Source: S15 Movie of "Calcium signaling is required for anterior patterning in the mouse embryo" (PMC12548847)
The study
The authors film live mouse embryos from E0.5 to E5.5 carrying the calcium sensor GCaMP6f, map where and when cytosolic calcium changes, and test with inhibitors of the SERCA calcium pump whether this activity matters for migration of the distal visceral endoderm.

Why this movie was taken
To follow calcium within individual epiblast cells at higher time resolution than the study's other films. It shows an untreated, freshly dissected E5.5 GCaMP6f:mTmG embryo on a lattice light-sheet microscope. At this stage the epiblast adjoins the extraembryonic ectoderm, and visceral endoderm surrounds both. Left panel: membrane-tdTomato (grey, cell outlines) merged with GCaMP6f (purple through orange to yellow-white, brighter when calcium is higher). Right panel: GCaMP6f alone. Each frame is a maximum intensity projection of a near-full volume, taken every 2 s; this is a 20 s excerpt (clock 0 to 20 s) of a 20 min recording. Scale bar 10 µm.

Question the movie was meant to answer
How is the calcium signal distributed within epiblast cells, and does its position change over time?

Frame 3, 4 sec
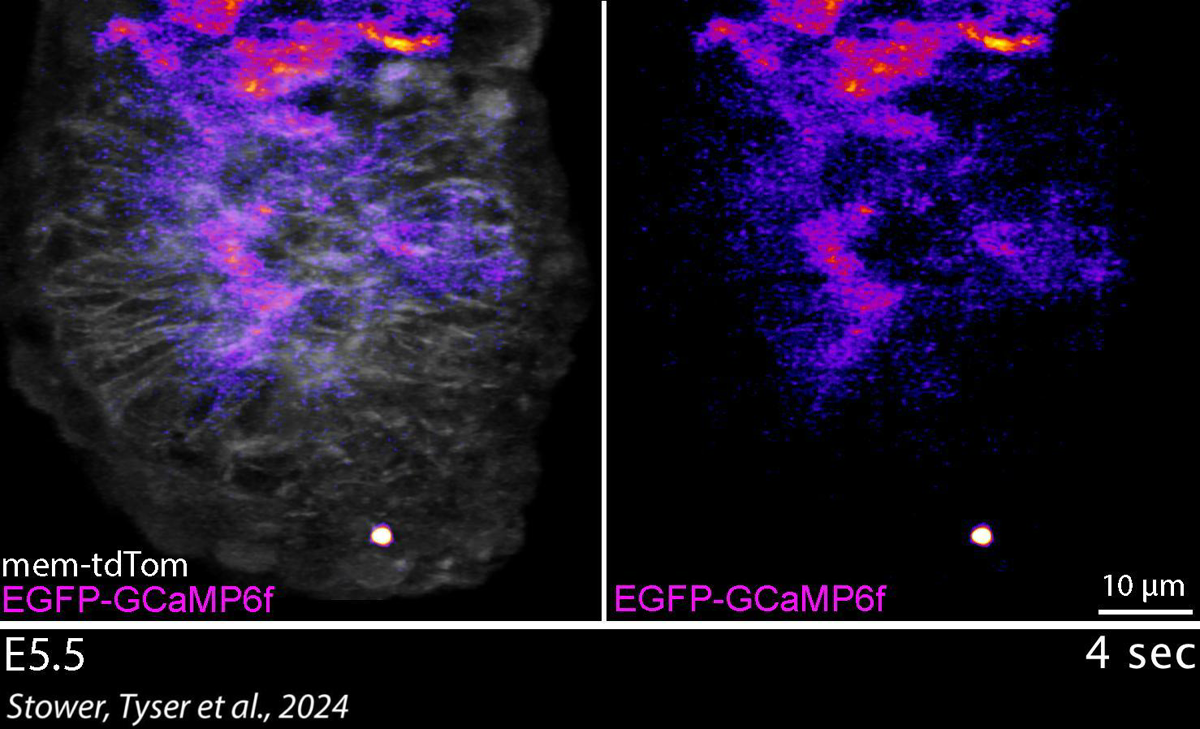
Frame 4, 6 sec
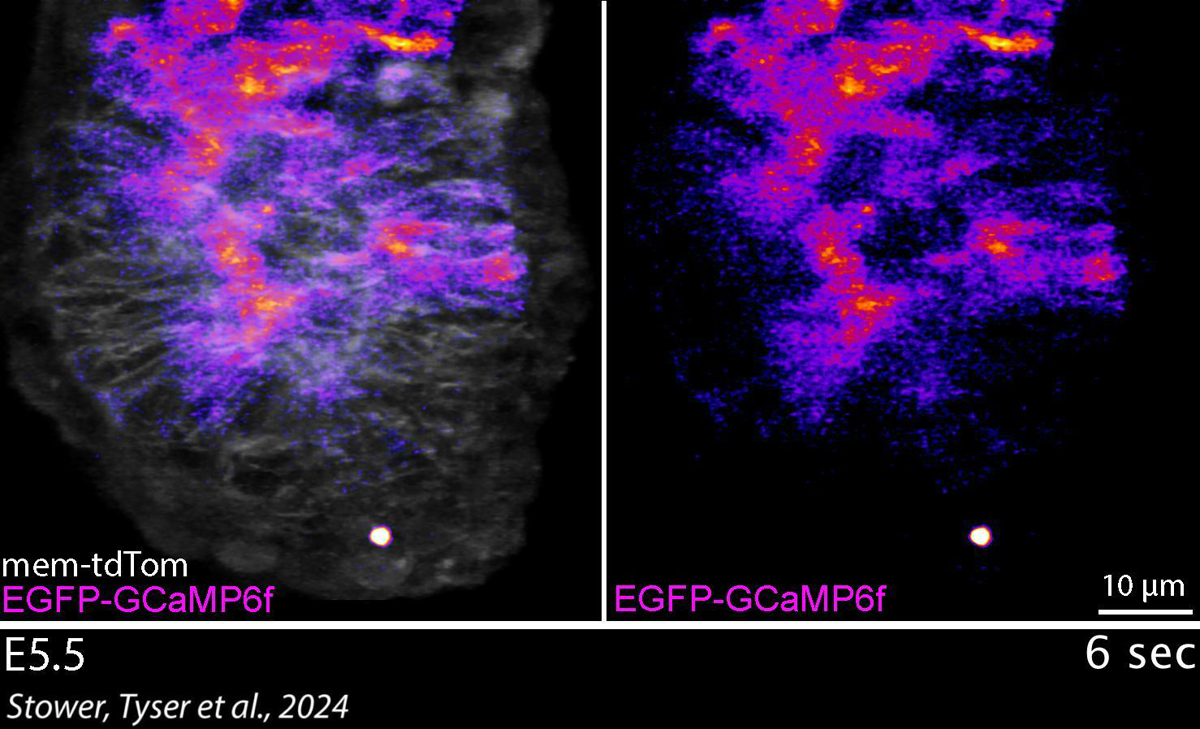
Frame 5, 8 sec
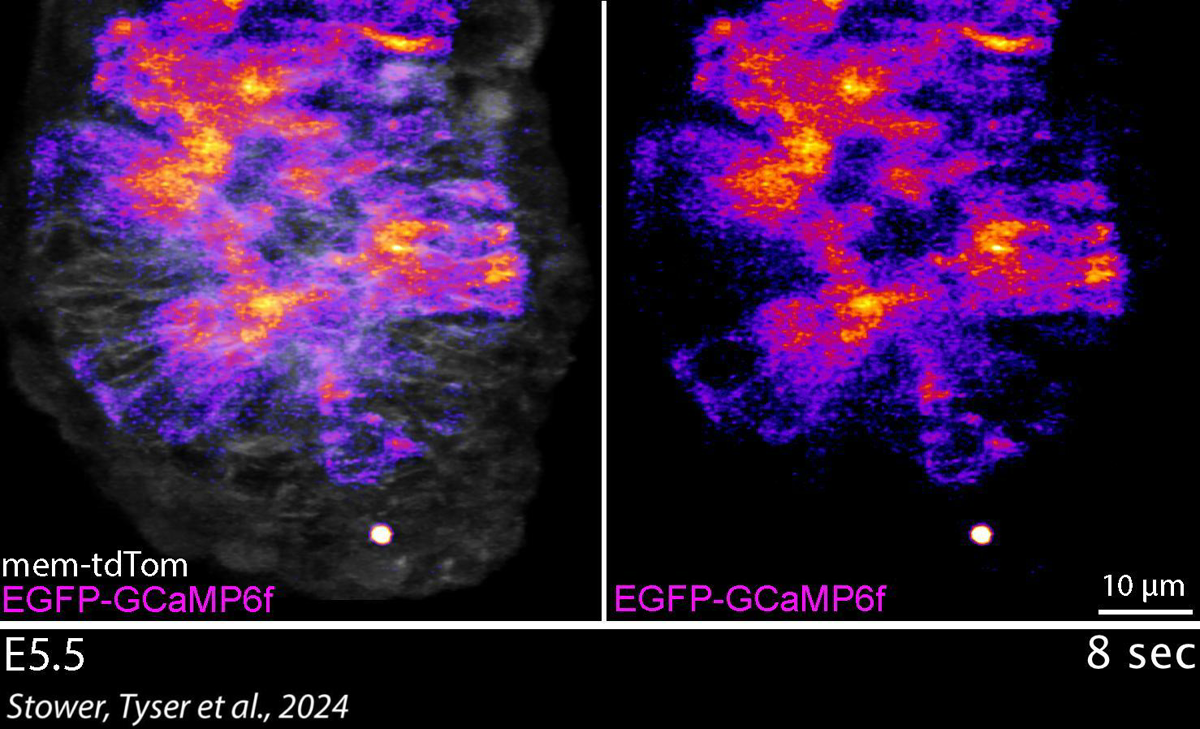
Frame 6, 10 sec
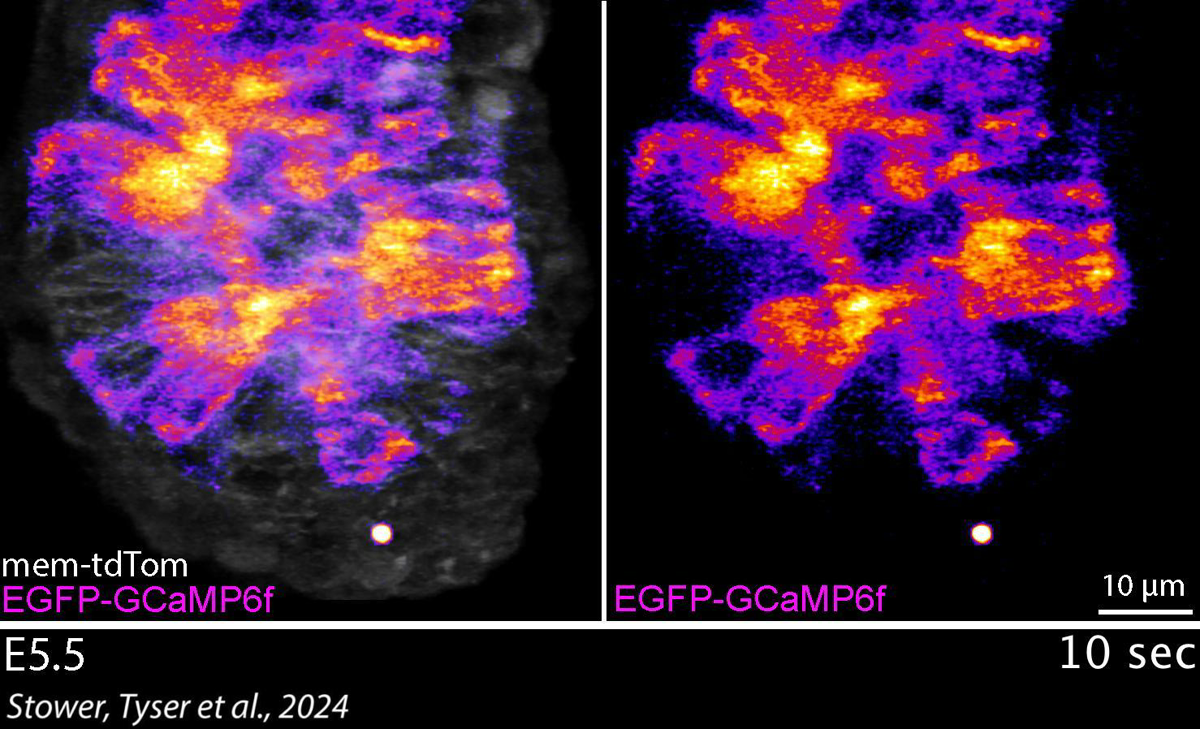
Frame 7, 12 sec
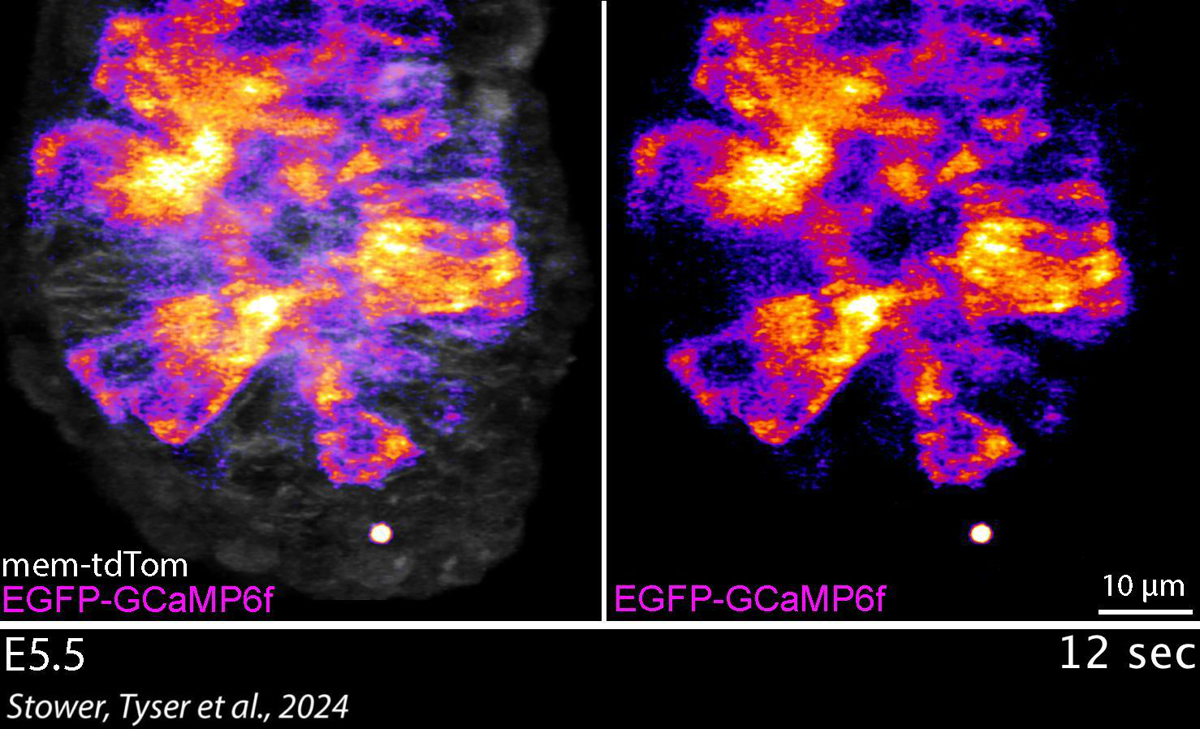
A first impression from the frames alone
The pulse builds slowly and ends abruptly, with nearly common termination. Seen: signal builds from 4 to 12 s, then most falls between 14 and 18 s. The proximal lateral site drops from strong to near baseline in one 2 s interval. Established knowledge: many release-driven transients rise quickly and decay more slowly as pumps work. Inference: the reversed shape suggests gradual recruitment of release followed by coordinated loss of drive. This could be a fall in IP3, or electrically coupled cells ending a shared depolarised plateau. The off-signal may be more shared than the on-signal. The display threshold could exaggerate the abruptness.

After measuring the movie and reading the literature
Calcium movie probably plays backwards
The calcium pulse in this mouse embryo movie seems to build slowly and stop suddenly, but the paper's own figure shows three of the same pictures in the opposite order, so the clip is very probably playing backwards and the real pulse starts fast and fades more slowly.

The decisive test, raw acquisition timestamps, could not be run. What follows is one pulse in one embryo.

In the file as posted, the pulse does build slowly and end fast. After inverting the colour map, the 20-80% rise has a median of 4.4 s and the fall 2.5 s. Rise is longer at 96% of 53 bright sites and, between fixed display levels, in 96% of 2,550 pixels, so a display threshold is not the cause. Outer lateral epiblast falls from 0.76 to 0.01 of peak in one frame. The common ending is loose: half-fall times spread 1.13 s against 1.29 s for half-rise, and basal parts end before apical parts in 4 of 4 sectors.

The proposed biology does not follow, because the clip very probably runs backwards. Fig 4C shows this event. Its 3 of 3 panels, labelled 2, 4 and 6 s, are movie frames 10, 9 and 8, with clock 18, 16 and 14 s, matched by eye; the early movie frames do not match. Either the figure or the movie is reversed.

Three lines favour the movie being the reversed one. Median rise is shorter than fall in 7 of 7 other E5.5 embryos, from five movies; the epiblast waves S13 and S14 show it at 98% of 45 and 87% of 15 sites. Support is weak in S12 (62% of 13) and one S10 embryo (68% of 19), and those movies mix tissues. Membrane dye away from GCaMP brightens through S15 in 50 of 71 blocks but dims in 60 of 88 blocks of S13 and 92 of 138 of S14, the direction bleaching would give if S15 is reversed; this is weak, with 21 blocks against. Last, the paper's apical-first onset appears in 4 of 4 sectors of reversed S15 and 3 of 4 in file order.

Against: Fig 4A also runs opposite to its movie, S13, so figure order is not proof, and S13's own order rests on waveform. S14 is the cleaner anchor, since its movie and Fig 4B agree. File frame 11 is about 30% dimmer for no known reason.

Inferred: in true time cells switch on quickly from the apical side and fade over several seconds; the apparent shared ending is the fast wavefront (15 µm/s in the paper) seen backwards. GCaMP6f is too fast to shape this. IP3, voltage and pumps are untested here.

The passages read do not mention reversal and no correction was found. The nearest paper opened is the source itself. What is new is a playback mismatch, not biology.

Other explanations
1) The movie is in true order (Fig 4C reversed) and the pulse really builds slowly and is shut off together by falling IP3 or the end of a shared depolarised plateau: about 5% for the order; the mechanism itself is untested. For: shape robust in file order, and Fig 4A shows figure order can be wrong. Against: opposite waveform in 7 of 7 other embryos, tdTomato trend (50 of 71 blocks), and an ordered, not common, ending (4 of 4 sectors).
2) Display threshold or gamma: under 1% as the main cause. Asymmetry persists between fixed levels (96% of 2,550 pixels). Frame-to-frame rescaling is not excluded formally, but the proximal-left patch stays similarly bright at 16-20 s.
3) Focus change, drift, repeated frames: under 1%. Bead size is stable, drift is about 6 px, no exact duplicates. The dim frame 11 comes after the fall.
4) GCaMP6f kinetics: under 1%. In vitro half-times at 37 °C are about 10 ms on and 63 ms off, much faster than 2 s sampling and with the wrong asymmetry.

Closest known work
Nearest: PMC12548847 (opened; source). Same event, plotted in Fig 4C in the opposite order as a fast apical-first onset. What is left as new is only the mismatch between movie S15 and Fig 4C (and between S13 and Fig 4A), and the measured rise/fall asymmetry; no new biology.
PMC5138832 (opened): GCaMP6f kinetics in vitro; shows the sensor is far faster than this waveform.
PMC4980486 (abstract only): InsP3R- and SERCA-linked intercellular calcium waves in fly wing discs; related wave type, other tissue, waveform not compared.
PMC8601605 and PMC5317010 (abstracts only): wing disc spikes and waves; waveform not compared.
PMC11458798 (abstract only): calcium waves in embryonic mouse gut mesenchyme; other tissue and mechanism.

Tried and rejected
Display threshold or saturation: rejected by fixed-level timing.
Duplicates, splices, focus: no sign, except an unexplained dim tdTomato frame 11.
Bead drift as an arrow of time: uninformative.
Figure order alone as the arrow: rejected, because Fig 4A and S13 also disagree.
tdTomato bleaching as proof: downgraded to weak support after block analysis (50 of 71 up).
My first statement that onset is apical-first in both directions: corrected. File order 3 of 4 sectors (right sector rho -0.07), reversed 4 of 4.
S12 (62% of 13 sites) and the third S10 embryo (68% of 19) are weak support for the waveform.
Registration of figure panels against frames could not be run.

